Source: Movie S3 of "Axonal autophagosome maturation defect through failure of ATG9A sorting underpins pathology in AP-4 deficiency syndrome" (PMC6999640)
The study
The authors use mice lacking Ap4e1, which encodes one subunit of the AP-4 protein-sorting complex, as a model of a human neurological disorder. They compare neurons cultured from knockout embryos with those from wild-type littermates, looking at axons, dendrites and autophagy.

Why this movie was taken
It belongs to the long-term live imaging of growing axons. The label printed in the frames reads AP4E1 WT, so this is the wild-type condition. Cultured hippocampal neurons, about 6 days in vitro, were transfected with GFP, which fills the cell and shows its shape; it does not mark any particular organelle. The signal appears dark on a pale background. It is a single panel, cropped around a growing axon. Images were taken every 5 min for 6 h (72 frames); the printed clock shows hours. No scale bar is visible in the frames supplied.

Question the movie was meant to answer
How does the shape of a wild-type axon, including its width along the shaft and near its tip, change over several hours?

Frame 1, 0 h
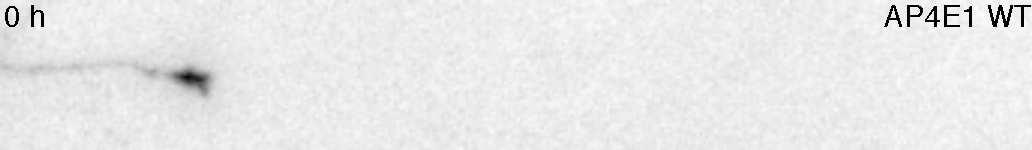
A young hippocampal neuron is building its axon, and its distal end is a thin shaft capped by a growth cone. In growth cones generally, actin polymerises at the leading edge and flows rearward while adhesions couple that flow to the substrate. Microtubules then advance from the shaft into the centre, and the rear narrows into new axon. Motors carry membrane and proteins out from the soma and return autophagosomes formed near the tip. AP-4 works far upstream, at the trans-Golgi network, where it sorts cargo including the autophagy protein ATG9A into outbound vesicles. This wild-type neuron has AP-4, so it sets the baseline for asking whether an axon keeps an even calibre over 6 h or swells along its shaft or near its tip.

At the start, the shaft is slender and fairly even, with no obvious swelling in the visible stretch. It widens only at the tip, where the GFP signal is strongest. Because GFP fills the cytoplasm, this mostly reports a thicker volume there, not a particular organelle. The growth cone is compact and wedge-shaped, with a short protrusion to one side; finer filopodia may be too thin to detect. No labelled process lies ahead, though unlabelled neighbours would be invisible. One frame cannot tell whether the cone is advancing or paused.

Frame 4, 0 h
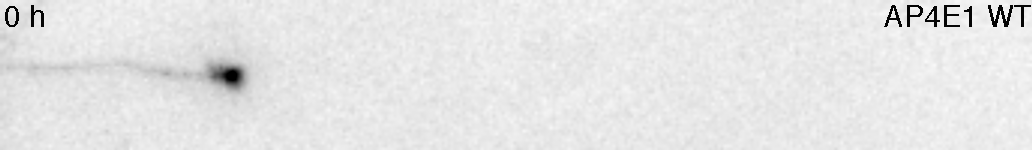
The axon is elongating: over about 15 min its growth cone advances by roughly its own length, moving forward in every interval, with the smallest step first. This settles the earlier uncertainty about whether it was paused. Where the cone sat at the start there is now only thin shaft, so the thick cytoplasm moved on with the tip and the rear narrowed behind it. Microtubules probably bundle there as the actin-rich margin withdraws, but GFP shows neither.

The cone also changes from a wedge to a compact, rounded body with stronger GFP signal, suggesting that cytoplasm is gathered into a thicker volume. Because it keeps advancing, this rounding is not a collapse with retraction. The side protrusion withdraws, one reappears briefly and is then gone, consistent with short-lived probing by actin-driven extensions. The shaft remains slender, with no lasting swelling, and the thick tip is the moving cone itself.

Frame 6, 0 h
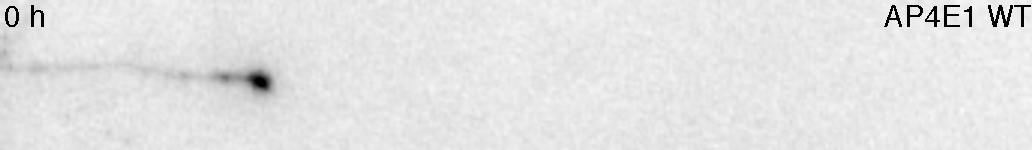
The growth cone keeps extending the axon, advancing by about its own length over these 10 min, with the longer step in the second interval. It first stretches into a slanted wedge, then shortens to a compact oval as it moves on, veering slightly to one side. The leading margin was probably gaining grip on that side before the bulk of the cone followed, though GFP shows neither adhesions nor actin.

Consolidation behind it is less complete than before. The diffuse rear of the cone has thinned into shaft, but a faint thickening persists where that rear had been and is now separated from the cone by newly formed axon. It is probably cytoplasm left behind as the neck narrowed, and its slight forward shift in the second interval suggests it is not fixed in place. A small packet moving along the shaft is an alternative. It is much weaker than the cone, so it is not yet evidence of a lasting swelling; the older shaft stays thin.

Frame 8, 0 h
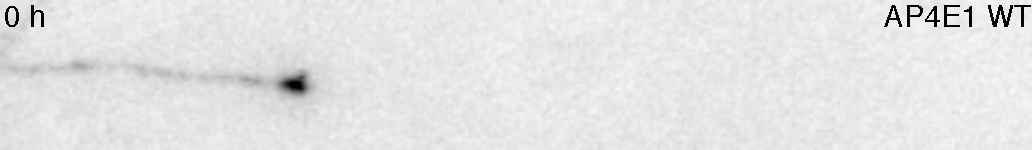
The growth cone keeps elongating the axon and speeds up, covering about one and a half of its own lengths in 10 min, with the longer step in the second interval. It also samples both sides as it goes: a short protrusion extends from one flank, then is gone 5 min later, when another appears at the opposite front corner. This turnover is consistent with actin-based extensions that are lost unless stabilised by adhesion or microtubules. The cone meanwhile changes from a compact oval to a wedge with a broad front and tapered rear, probably as its margin spreads and its neck narrows.

The thickening behind the cone weakens, and the faint signal remaining there lies farther forward. This argues against a fixed swelling and fits cytoplasm redistributing toward the tip or a small moving packet. A slight thickening also shows in the older shaft, farther forward than similar faint ones earlier; 5 min sampling cannot establish that they are the same packet. Shaft calibre therefore fluctuates mildly, without a lasting swelling.

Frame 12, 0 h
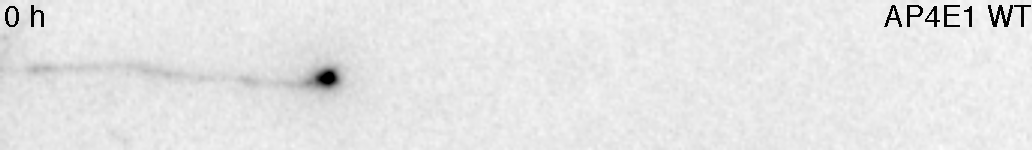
The growth cone is still extending the axon, but more slowly: it takes about 20 min to cover roughly its own length, where earlier it took about 10. The shortest step comes first, as the cone loses its front-corner protrusion and draws into a compact body. It then stretches obliquely with a trailing rear, spreads into a triangle with a short forward extension, and rounds up again, advancing in larger steps throughout. The slow step probably reflects a brief loss of leading-edge grip, but later rounding accompanies continued advance, so compact shape alone does not mean stalling.

The trailing rear thins into new shaft within 5 to 10 min, consistent with the neck consolidating behind the cone. Faint thickenings along the older shaft strengthen and then fade or shift between frames, suggesting cytoplasm or cargo being redistributed. None grows into a swelling, so this wild-type axon keeps a slender shaft and a thick tip.

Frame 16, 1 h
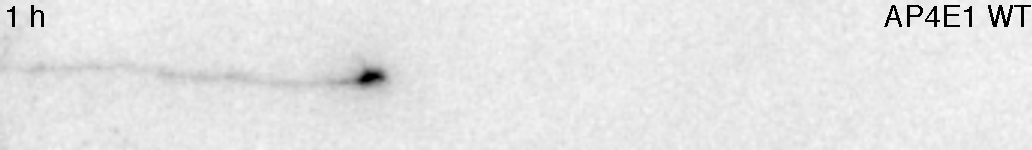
The growth cone keeps lengthening the axon, moving forward by about one and a half to two of its own lengths in 20 min, in a stretch-then-follow sequence. First its front extends obliquely with a faint corner protrusion while its rear stays put, so the bulk barely moves. Over the next 5 min the cone contracts into a small, rounded body farther ahead, its largest step. The leading margin probably gripped first, and tension or cytoplasmic flow then brought the rear forward.

That advance leaves a thick neck, which thins to a faint remnant and then to slender shaft within 10 min, while the cone elongates again and a faint protrusion appears on its flank. In the older shaft, a focal thickening is followed by a broader one reaching farther forward, which then fades. This fits cytoplasm or cargo moving tipward; an actin wave is possible, but GFP cannot identify it. No swelling persists.

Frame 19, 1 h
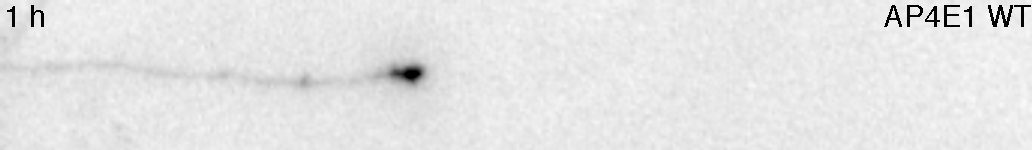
The growth cone keeps extending the axon by a little more than its own length in 15 min, advancing in every interval with the shortest step in the middle. It again follows the stretch-then-follow sequence: the oblique wedge gathers into a small round body, stays compact through the shorter step, then lengthens with a tapering rear and a faint flank protrusion. The thick, slightly beaded neck left by rounding thins into shaft over the next 10 min, probably as the membrane narrows around bundled microtubules.

In the older shaft, a small thickening appears and, 5 min later, a sharper one with a short sideways spur sits about one cone length farther forward. If they are the same structure, it is travelling faster than the tip. The spur slightly favours an actin-rich wave over a packet of cargo, since such waves in hippocampal axons resemble small growth cones, but GFP cannot confirm this. The rest of the shaft stays slender; whether this thickening persists is not yet clear.

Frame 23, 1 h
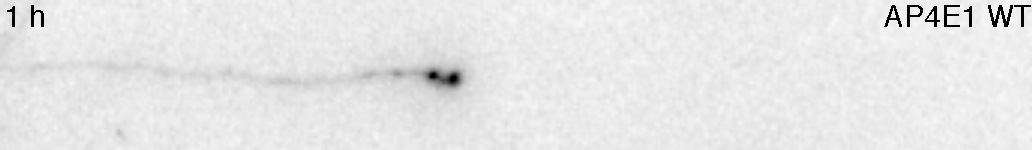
The growth cone advances by about its own length in 20 min, and for the first time its leading edge falls back. It stretches into a small core with a thin extension ahead. That extension then withdraws while the core holds its place and gathers into a round body with a fine side protrusion. Probably the front lost its grip and was pulled in by actomyosin, while the core stayed anchored. Growth then resumes: a second thick body forms ahead, joined by a thin bridge to one left where the round cone had been. Cytoplasm is probably being transferred to the new front, though the rear body could be a forming varicosity.

The spurred thickening in the shaft does not persist. Faint thickening appears farther forward, the distal shaft briefly becomes thicker and beaded as the cone core shrinks, and then it thins as the cone enlarges. This suggests cytoplasm exchanging between neck and cone; a wave feeding the tip is possible, but its arrival was not seen.

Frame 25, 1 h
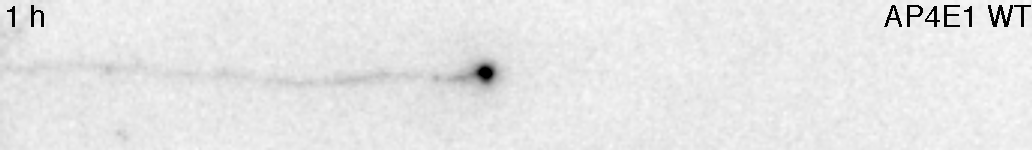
The growth cone completes the transfer begun in the last interval: cytoplasm gathers into the front body, which becomes the whole cone, while the axon lengthens by about one and a half to two cone lengths in 10 min. The rear body stays where it was but loses most of its GFP signal in the first 5 min and is almost gone after the second, as the front body grows thicker. Fading in place suggests that its contents drained forward through the bridge, probably pushed by contraction of the rear cortex, rather than the body being dragged along. This argues against the forming varicosity suggested earlier.

The larger step comes first. The cone then rounds up as it advances less, with a faint tapering neck behind it that is probably consolidating into shaft. The beading in the distal shaft has also cleared, so the thickened stretch was transient and the wild-type axon again has a slender shaft with its volume concentrated at the tip.

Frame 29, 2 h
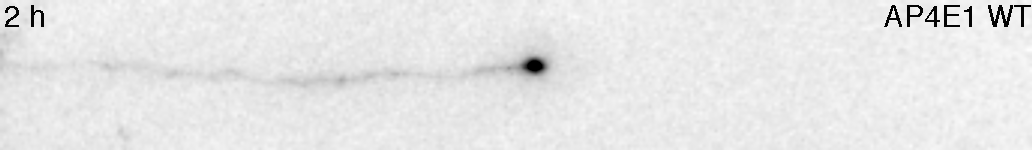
The growth cone extends the axon by a little over two of its own lengths in 20 min, exploring a second direction before continuing nearly straight ahead. Its round body first draws out a tapered neck. It then spreads into a wedge with a distinct arm reaching obliquely forward from one front corner, while the bulk moves only a short way. Five minutes later the arm is gone: the cone has stretched along the axon's course, and a small bump on its rear flank lies about where the arm's base was. The main front therefore probably overtook the arm as it withdrew, as expected if its actin-based extension was not stabilised by adhesion or invading microtubules.

The two larger steps follow, ending in a compact oval, probably as contraction gathers the rear into the front. The thick neck narrows to shaft with only a faint bead left, and mild unevenness in the older shaft builds into no swelling.

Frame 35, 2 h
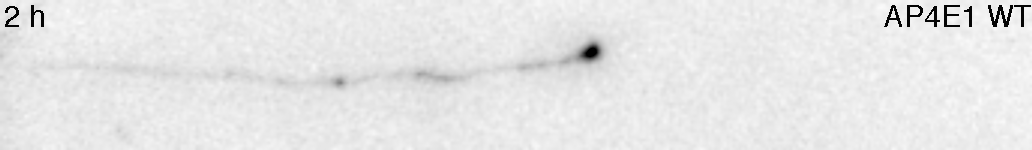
The growth cone pauses for about 5 min, then restarts by the forward transfer of cytoplasm seen earlier. Its compact body first divides into two joined lobes: the rear holds position while the front pushes ahead and slightly sideways. Within another 5 min most of the GFP-filled volume is in the front lobe. The rear lobe shrinks to a bead that stays put and fades into shaft over the next 10 min, again suggesting draining and neck consolidation rather than a forming varicosity. After this large step the cone advances in smaller, regular ones, curving gently to one side, for about two and a half cone lengths in 30 min.

In the older shaft, a thickening sharpens into one with a short sideways spur, then signal spreads forward and weakens. A small bead later appears near the same site, with a broader thickening ahead of it. Travelling packets or actin waves could explain this, but the recurrence also allows a local site of weak protrusion. No large swelling forms; the bead's persistence is untested.

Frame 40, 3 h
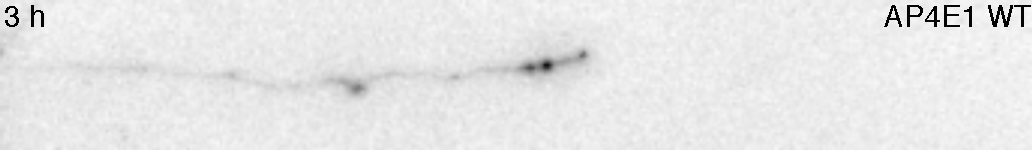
The axon stops elongating for the first time over an extended period, about 25 min, and the growth cone loses most of its volume. The cone first puts out a short forward protrusion, which is gone 5 min later. Its body then shrinks steadily to a small terminal bead, while a faint thickening just behind it grows into a thick body and becomes the larger of the two. The tip slips back only slightly, so it probably remains anchored while cytoplasm drains rearward, reversing the earlier forward transfers. The GFP signal lost from the cone is roughly matched by the gain just behind it, and the thick body first sits about half a cone length farther back, both of which favour drainage. The cone's signal is clipped at first, though, so material held up on its way from the shaft could still contribute. Actomyosin contraction with poor leading-edge grip could drive this.

By the end a second bead stands behind the thick body, close to a faint one present since the first 5 min, so it does not by itself show rearward movement. This near-tip swelling has lasted 10 to 15 min in a wild-type axon.

In the older shaft, the earlier bead spreads and disperses within 10 min, but a larger thickening with a sideways bulge later forms near the same place. That recurrence strengthens the case for a local protrusive site, although another wave remains possible.

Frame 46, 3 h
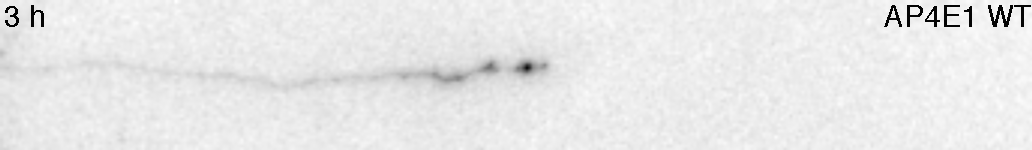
The axon now retracts: its end withdraws a little over one and a half cone lengths, mostly in the first 15 min. The thick body holds its place, filling only briefly, while the thin process beyond it shortens to a bead and is absorbed, leaving the body as a small, rounded terminal bulb. The near-tip swelling was therefore a stage of reversible tip remodelling, not a separate lesion of the shaft.

Meanwhile the thickening in the older shaft gives way to others farther forward. One advances through successive frames, carries a short spur, and joins the rear of the bulb after about 20 min; if it is one structure, it travels about four times as fast as the cone had been growing. This weakens my local-site reading and favours an actin-rich wave, although GFP cannot identify it. In 1- to 2-day-old hippocampal neurites, the cone retracts toward an approaching actin wave and merges with it, and blocking myosin II abolishes that retraction (PMC5741660). Such a pull probably acts here too, alongside lost distal adhesion.

Arrival does not restart growth. The bulb's front fades to a small bead and the rear weakens too, so the tip region loses almost half its GFP signal while the shaft just behind gains nearly as much. Rearward drainage probably contributes, but a second spurred thickening is also moving tipward through that stretch.

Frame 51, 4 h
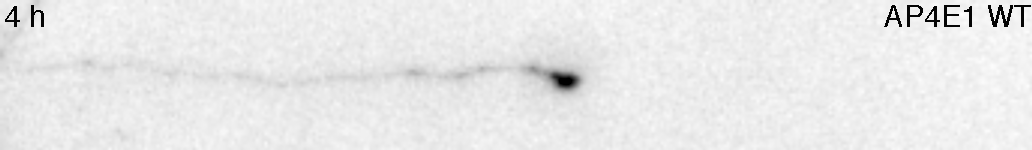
The second thickening reaches the axon's end, rebuilds the growth cone and is followed by renewed elongation. The end first slips back another half cone length over 10 min, so retraction stops only as the two bodies merge. In the first 5 min the incoming thickening swells just behind the terminal bulb while the shaft behind it thins and the small bead ahead of the bulb is lost. The two bodies then fuse into an elongated mass, which gathers by 15 min into one dense, rounded cone near the bulb's old position. GFP signal at the tip at least doubles over these 15 min as it falls by about a third in the shaft behind, consistent with delivery from the shaft. The cone moves a short step, then about one cone length in the last 5 min, veering to one side and drawing out a tapered neck.

The first arrival alone did not restart growth; this one may have supplied enough cytoplasm, and perhaps actin and membrane, for the front to regain grip. Pulling back, merging and enlarging is what cones do when actin waves arrive in younger hippocampal neurites (PMC5741660), so the sequence strengthens the wave reading, though GFP cannot show actin. Whether waves cause growth is disputed: one study links them to bursts of extension (PMC4805541), while the other finds no net boost (PMC5741660). The near-tip swellings have resolved into the cone, and the shaft keeps only faint, small thickenings.

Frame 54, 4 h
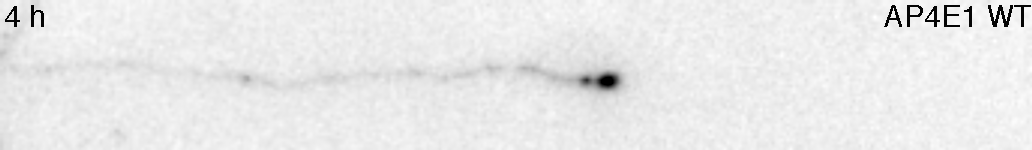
The growth cone sustains its renewed elongation, advancing about one and a half to two of its own lengths in 15 min, although each step is smaller than the last. It first pulls its oblique neck into a rounded body with a short tapered rear, then divides into two joined lobes. The rear lobe stays where the rounded cone had been and shrinks to a bead, while the front lobe moves ahead and regains a dense, oval volume. This repeats the earlier forward transfer: cytoplasm probably drains through the narrowing neck as the rear contracts. Within the last 10 min the tip passes the farthest point it had reached before retracting, so the lost length is fully recovered and the regrowth is more than a brief rebound.

In the older shaft, a thickening weakens and then reappears as a sharper bead near the same place. It could be a new packet or the start of another actin wave, but no forward movement is visible yet. The rest of the shaft stays slender.

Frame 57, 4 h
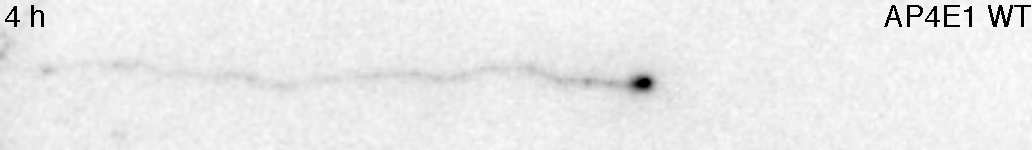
The growth cone keeps extending the axon, covering nearly one and a half of its own lengths in 15 min, after nearly stalling for the first 5 min. During that stall the cone loses much of its GFP-filled volume and becomes a thin, angled body with its front turned to one side, while the shaft just behind it thickens slightly. Some cytoplasm probably shifted back into the neck as the margin flattened and probed sideways, unlike the longer drainage that preceded retraction. The cone then refills into a dense, rounded body and takes two larger steps. A bead left where the cone had been fades within 5 min, and the earlier rear lobe is only a faint trace, so the neck is again consolidating into shaft.

The bead in the older shaft disperses without moving forward, which argues against it starting a wave. A new thickening farther back holds its place for 5 min; its fate is unclear. No lasting swelling forms.

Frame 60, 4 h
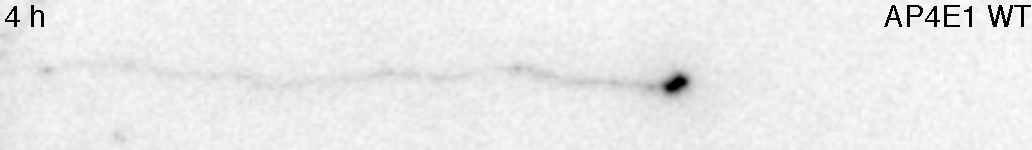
The growth cone continues steady elongation, advancing about one and a half of its own lengths in 15 min without the stall seen last time. It spreads from an oval into a wedge with a broad front, gathers into an oval with a short protrusion on one flank, then lengthens into a dense, oblique body whose front leans to the same side. Unlike many earlier protrusions, this one may have gained enough grip for cytoplasm to follow it, producing a slight turn. The neck is briefly faint and beaded, then becomes even, so the cone leaves no swelling behind.

In the older shaft, a small bead near the proximal end of the visible axon stays put throughout, probably the thickening left unresolved last time. It strengthens for about 10 min and then weakens again, suggesting a minor stationary varicosity or locally held cargo rather than a wave. Thickenings elsewhere appear farther forward in successive frames, but their wide spacing prevents confident tracking as one packet. The wild-type shaft otherwise stays slender.

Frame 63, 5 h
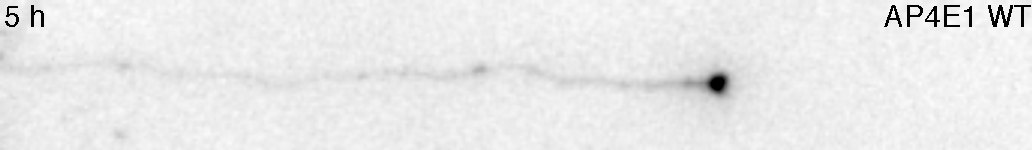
The growth cone keeps extending the axon, by about one and a half of its own lengths in 15 min, and straightens its course. It barely moves in the first 5 min while its oblique body tapers behind, then takes two larger steps. During the first of these it becomes a smaller oval aligned with the shaft, and the neck thickens unevenly. The cone then regains a rounded, broad-fronted body while the neck thins. Cytoplasm probably lagged in the neck and then followed the front, as in earlier transfers. The sideways lean did not become a sustained turn, so grip on that flank was probably temporary.

In the older shaft, the proximal bead largely disperses within 5 min, weakening my stationary-varicosity reading. A small bead farther forward sharpens and holds for 10 min. Nearer the cone, one thickening fades and another appears slightly behind its site; rearward movement or a newly arrived packet could explain this. The wild-type shaft develops no large swelling.

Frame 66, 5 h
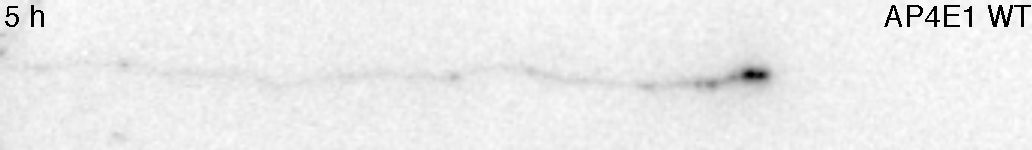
The growth cone keeps extending the axon, by about one and a half of its own lengths in 15 min, with the largest step last. Its rounded body leans to one side, lengthens into an oval and finally stretches into a slender cone with two joined lobes. This last step costs it much of its GFP-filled volume, while the neck becomes thicker and beaded, partly where the cone sat at the start. The front probably advanced faster than cytoplasm could follow, or some drained rearward. Similar loss preceded the retraction, but here the tip is still advancing, and two-lobed cones have previously refilled at the front.

In the older shaft, the bead that had held for 10 min blurs and then sharpens again at the same place, so a weak fixed thickening probably persists there; a slight focus change could explain its fading. Nearer the cone, the bead that had just appeared is lost, and a broad thickening about one cone length behind it gathers into a smaller bead. Rearward movement or a new packet could explain this. No large shaft swelling forms.

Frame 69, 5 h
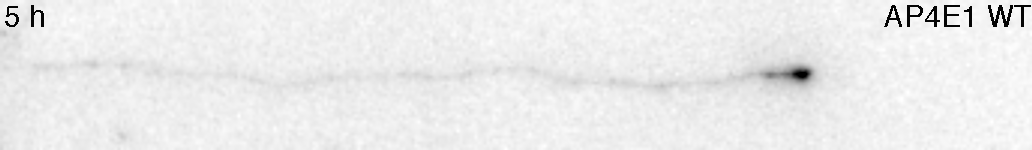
The growth cone refills and keeps extending the axon, by nearly two of its own lengths in 15 min. In the first 5 min its two lobes merge into one dense, rounded body slightly farther ahead, while the thick, beaded neck becomes thinner and smoother. This favours cytoplasm catching up with the front over the rearward drainage I considered last time, and it separates this episode from the one that preceded retraction.

The cone then advances only a short way, leaning slightly to one side, before its largest step brings it back in line with the shaft. That step leaves a tapered neck where the cone had just been, probably cytoplasm still following the front or awaiting consolidation into shaft.

In the older shaft, the sharpened mid-shaft bead spreads and disperses within 5 to 10 min, so it is no fixed varicosity. The weak bead nearer the proximal end stays at its site, only fading slightly, and the most proximal one reappears briefly at its old place. Small spots of the shaft may therefore be lastingly or recurrently a little thicker, but none enlarges, and the wild-type shaft stays slender.

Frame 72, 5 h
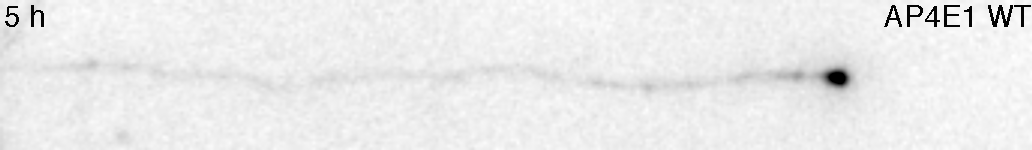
The growth cone ends the recording still extending the axon, by about one and a half of its own lengths in 15 min, with most of that in the first 5 min. It then advances in two short steps while broadening from a tapered oval through a wedge into a large, dense, rounded body. Cytoplasm probably caught up with the front as the rear contracted. The neck left last time thins into shaft, supporting consolidation. A small bead just behind the cone holds for 5 min and is then lost, while a faint, broader thickening appears farther back; slight defocus may exaggerate the final widths.

In the older shaft, the two weak proximal beads are now faint, and a third shows between their sites without enlarging. Over 6 h, this wild-type axon kept a slender shaft with weak thickenings that changed or stayed small; stretches laid down earlier lost roughly half their GFP signal without broadening, so the shaft probably goes on thinning after the cone has passed, although bleaching or focus could contribute. Its large near-tip swellings were reversible stages of cone remodelling. What AP-4 contributes needs the knockout comparison.

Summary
This wild-type hippocampal axon grows by repeated stretching, filling and narrowing at its growth cone. The front extends, cytoplasm follows into it, and the rear thins into new shaft. Actin, adhesion, myosin and microtubules probably drive these steps, but GFP shows only the shape of the cytoplasm.

From 0 to nearly 3 h the axon elongates with brief stalls. Its cone alternates between wedges and compact bodies, losing side protrusions within minutes. From late in clock 1 h, two-lobed cones repeatedly advance as the front lobe fills and the rear lobe fades in place. Around 3 h growth stops for about 25 min and volume builds up behind the shrinking tip; the end then falls back, in all by nearly three cone lengths from its farthest reach. Shaft thickenings move tipward and join the terminal bulb. The first arrival does not restart growth; the second, late in clock 3 h, is followed by a rebuilt cone and, from the start of clock 4 h, renewed elongation that regains the lost length within about half an hour and continues with brief stalls to the end. The visible stretch of axon becomes about four times as long, still slender behind a thick tip.

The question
The shaft stays slender over 6 h, with small, weak thickenings. Most appear, move or disperse within minutes; a few faint ones stay at or return to one spot for tens of minutes without enlarging. Older stretches lose roughly half their GFP signal without broadening, so the shaft probably thins further after the cone passes, although bleaching or focus could contribute. Near the tip, width changes far more: the cone switches between wedge, oval, two-lobed and rounded forms, and a thick body stands behind the tip for about half an hour around the 3 h retraction before the cone is rebuilt by 4 h.

The movie answers the question clearly for this axon's shape, but only partly for wild-type axons generally. It shows one cell, without a scale bar, and the cone's signal is clipped, so its volume is underestimated. On its own it cannot show what AP-4 does. In the matched knockout movie (Movie S4), strong beads left along the axon stayed near fixed sites for two to more than three hours, whereas no shaft bead of similar strength here outlasted about 15 min. Swellings along the axon are also reported in fixed-time images of hippocampal neurons from AP-4 knockout mice (PMC5940238). The contrast suggests that the wild-type axon clears its swellings as it remodels, though it rests on one axon of each kind.

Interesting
1. Tipward thickenings, some with a side spur, reached the stalled tip, and the second preceded regrowth. The first moved about four times as fast as the growing cone, if it was one structure, and the end retracted as it approached. They may be actin-rich waves: in younger hippocampal neurites, cones retract toward arriving waves, merge with them and enlarge, without a net gain in growth (PMC5741660), although another study ties waves to growth bursts (PMC4805541). Confidence is moderate for movement, low for identity and for any part in restarting growth. Image an actin reporter with a volume marker every 10 to 30 s, and locally inhibit actin assembly or myosin II before arrival.

2. Rear lobes faded in place while front lobes filled, and before the retraction the signal lost from the cone roughly matched the gain behind it. This suggests that cytoplasm is squeezed through a narrow neck in either direction. Confidence is moderate, because the forward sequence recurred. Photoactivate GFP in the rear lobe and follow it, with and without myosin II inhibition.

3. A large near-tip swelling lasted many minutes, preceded retraction, and resolved. A single snapshot could mistake it for a stable axonal swelling. I am confident it was reversible, less so that it predicts retraction, since it was one episode. Because swelling duration looks so different in the knockout movie, score duration and outcome blind in many wild-type and knockout axons, with microtubule and ATG9A or LC3 reporters.

